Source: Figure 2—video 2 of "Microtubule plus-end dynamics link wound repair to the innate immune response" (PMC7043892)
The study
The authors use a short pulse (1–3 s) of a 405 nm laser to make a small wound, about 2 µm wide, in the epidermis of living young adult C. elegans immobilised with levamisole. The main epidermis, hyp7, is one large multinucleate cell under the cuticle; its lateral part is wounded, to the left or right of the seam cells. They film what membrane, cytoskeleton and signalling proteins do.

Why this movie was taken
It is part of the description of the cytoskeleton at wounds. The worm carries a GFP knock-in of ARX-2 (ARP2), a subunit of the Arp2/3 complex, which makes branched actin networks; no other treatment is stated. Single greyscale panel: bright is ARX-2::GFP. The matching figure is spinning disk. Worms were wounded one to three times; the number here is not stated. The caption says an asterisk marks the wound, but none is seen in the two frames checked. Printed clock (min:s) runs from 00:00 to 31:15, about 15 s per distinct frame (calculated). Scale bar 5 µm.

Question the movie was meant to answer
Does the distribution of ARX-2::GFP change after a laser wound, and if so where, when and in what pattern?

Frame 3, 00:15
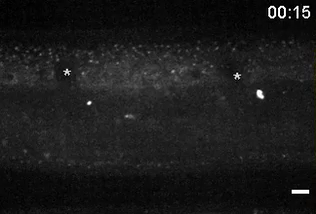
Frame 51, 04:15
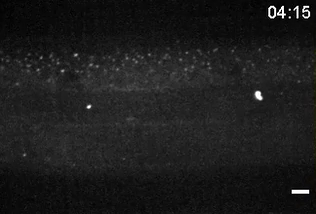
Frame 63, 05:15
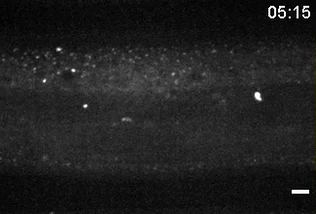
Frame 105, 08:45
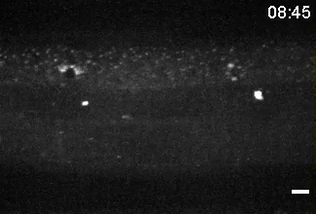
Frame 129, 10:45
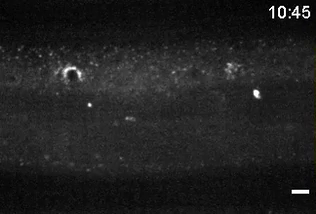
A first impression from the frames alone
A short-lived wave of unusually bright, apparently mobile ARX-2 puncta precedes the rim. Seen: between about 04:15 and 07:00 a few puncta far brighter than the resting ones appear around the clearer wound, some on its margin and some several µm out, and their positions differ between frames. One bright punctum lies about 4-5 µm from where a similar one sat 15-45 s earlier. They are absent at 00:00-03:30 and are not prominent once the arc is thick. Inference: if these are the same particles, they move at tenths of a µm per second, which is plausible for vesicles pushed by branched-actin tails. They could be membrane retrieved from, or delivered to, the wound before the cortex organises. The alternative is separate sites switching on and off, or structures entering focus at 05:15. The notes mention a possible movement but do not treat it as a distinct phase.

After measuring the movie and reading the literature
Fixed Arp2/3 spots flash before wound ring forms
In one worm, six spots within about 9 µm of a laser wound brightened with a branched-actin protein for one to a few minutes around the time the repair ring began; they lit up and faded in place and did not travel as first suggested, but whether the wound causes them is untested.

Two limits come first. This is one worm with one pre-wound frame, no unwounded ARX-2 film exists in the set, and no marker says what the spots are. And the only other movie measured, an actin reporter, repeats the immobility (3 of 3 new spots) but not the closeness to wounds (1 of 3 within 9 µm).

The first reader saw unusually bright ARX-2 puncta around the clearer wound before its rim formed and suggested they move. The puncta are real; at this wound the movement is not.

About four minutes after wounding, places with nothing above background rose to roughly four times the contrast of a typical resting punctum. Of six sites, two lay on the margin, where the arc then grew; four lay 7-9 µm out, stayed bright one to about three minutes and faded without joining it. Three weaker ones followed by the second wound. At a strict threshold, 5:15-7:15 holds six near the first wound, three near the second and none in a far area over three times larger; at a looser threshold four far sites appear, one far resting punctum had already brightened at 2:15, and single events continue after the rim. Local enrichment is likely, wound causation unproven, and a discrete pre-rim phase only partly upheld.

With drift removed, six of six sites sit about as still as resting puncta. One lit again a minute later within 0.4 µm. The 4 µm 'jump' is one site appearing as another vanishes, exactly between 5:00 and 5:15, where, as at every later 21st time point, tissue brightness leaps. I infer the film is joined from six runs, possibly with unrecorded gaps; two sites that appear fully formed at 5:15 may owe that to the join. Others rise smoothly within a run. Near the second wound three of four tracks shifted 1.2-1.7 µm, probably from one poorly registered frame, so stillness there is not established.

The best reading is ARX-2 switching on and off at fixed sites. Rim seeding for the marginal sites and membrane retrieval for the distant ones are guesses; the nearest opened paper shows endocytic puncta in a wave around resealed endothelial wounds. Peri-wound ESCRT puncta in worm epidermis are mobile and follow larger wounds.

The source paper reports only recruitment 'similar to actin'. Figure 2B shows one flash at 07:30 without comment and skips the main phase. The deciding experiment is ARX-2 with a clathrin or dynamin marker at 1-2 s, with unwounded controls.

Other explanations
1. Vesicles pushed by actin tails at tenths of a µm/s (first reader). For: A vanishes as E appears about 4 µm away; 3 W2 tracks shift 1.2-1.7 µm. Against: one handover, at an acquisition break; 6 of 6 W1 sites at 0.011-0.021 µm/s like resting puncta; A returns; E, F and second A coexist in pairs; W2 shifts coincide with a poorly registered frame. At 15 s sampling, motion followed by loss between frames cannot be excluded. About 5%.
2. Structures entering focus. For: D and E are fully bright at 5:15 with the brightness step, A goes and B dips there, and one resting punctum fades, so their onsets and ends are uncertain. Against: A, B, C rise within 4:00-5:00 and F and second A within 5:30-7:15 without a step; neighbouring resting puncta do not rise with them. About 8% as main cause.
3. Spontaneous brightening unrelated to the wound (sites fixed, cause different). For: far events (1 early; 4 at the lower threshold), Lifeact spots far from wounds, no unwounded film. Against: 6 W1 and 3 W2 versus 0 far at the strict threshold in 5:15-7:15. About 30%; it competes with wound causation, not with immobility.
4. Laser autofluorescence. Against: 4 min delay, on-off kinetics, distance. Under 2%.
5. Compression or repeated frames. Exact triplicates removed; spots last many time points. Under 1%.

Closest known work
NEAREST: PMC11672324 (opened, passages): laser-wounded HUVEC; Amphiphysin-1 and Dynamin-2 puncta form in a wave around the wound after resealing (30-40 s), last minutes, diminish, not raised in unwounded cells; read as clathrin-mediated endocytosis. Same: short-lived puncta in a zone around a laser wound. Left as new here: ARX-2 as the marker, worm epidermis, onset near 4 min; no shared mechanism is shown.
PMC13762749 (opened, passages): C. elegans epidermis; ~10 µm laser wounds give VPS-32 puncta tens of µm out that move, vanish, fuse and gather at the margin; ~1 µm wounds only focal puncta. Differs in protein, wound size, mobility.
PMC7855202 (opened, passages): review; worm wound actin ring needs CDC-42 and Arp2/3; no puncta in passages read.
PMC9564287 (opened, passages): Dictyostelium; WASP and Arp3 reach the wound before actin, at the wound itself.
PMC5943408 (abstract): ARP2/3 at clathrin-independent endocytic sites. PMC2639383 (abstract): dynamic Arp2/3 puncta in spreading cells.
Xu and Chisholm 2011, cited for worm Arp2/3 wound actin, was not found by search and not opened.

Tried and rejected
Motion at W1: rejected by sub-pixel and linked tracking against resting puncta. Motion at W2: not resolved. Focus as the whole cause: rejected, since A, B, C, F rise inside continuous runs. Strict absence before 3:30: rejected. A phase confined to before the rim: not upheld, single off-margin events continue to 31 min. Wound-centred repeat in Lifeact: not found. Late registration is less certain; asterisks contaminate counts at 0:15-2:00. RAB movies were judged by eye only.

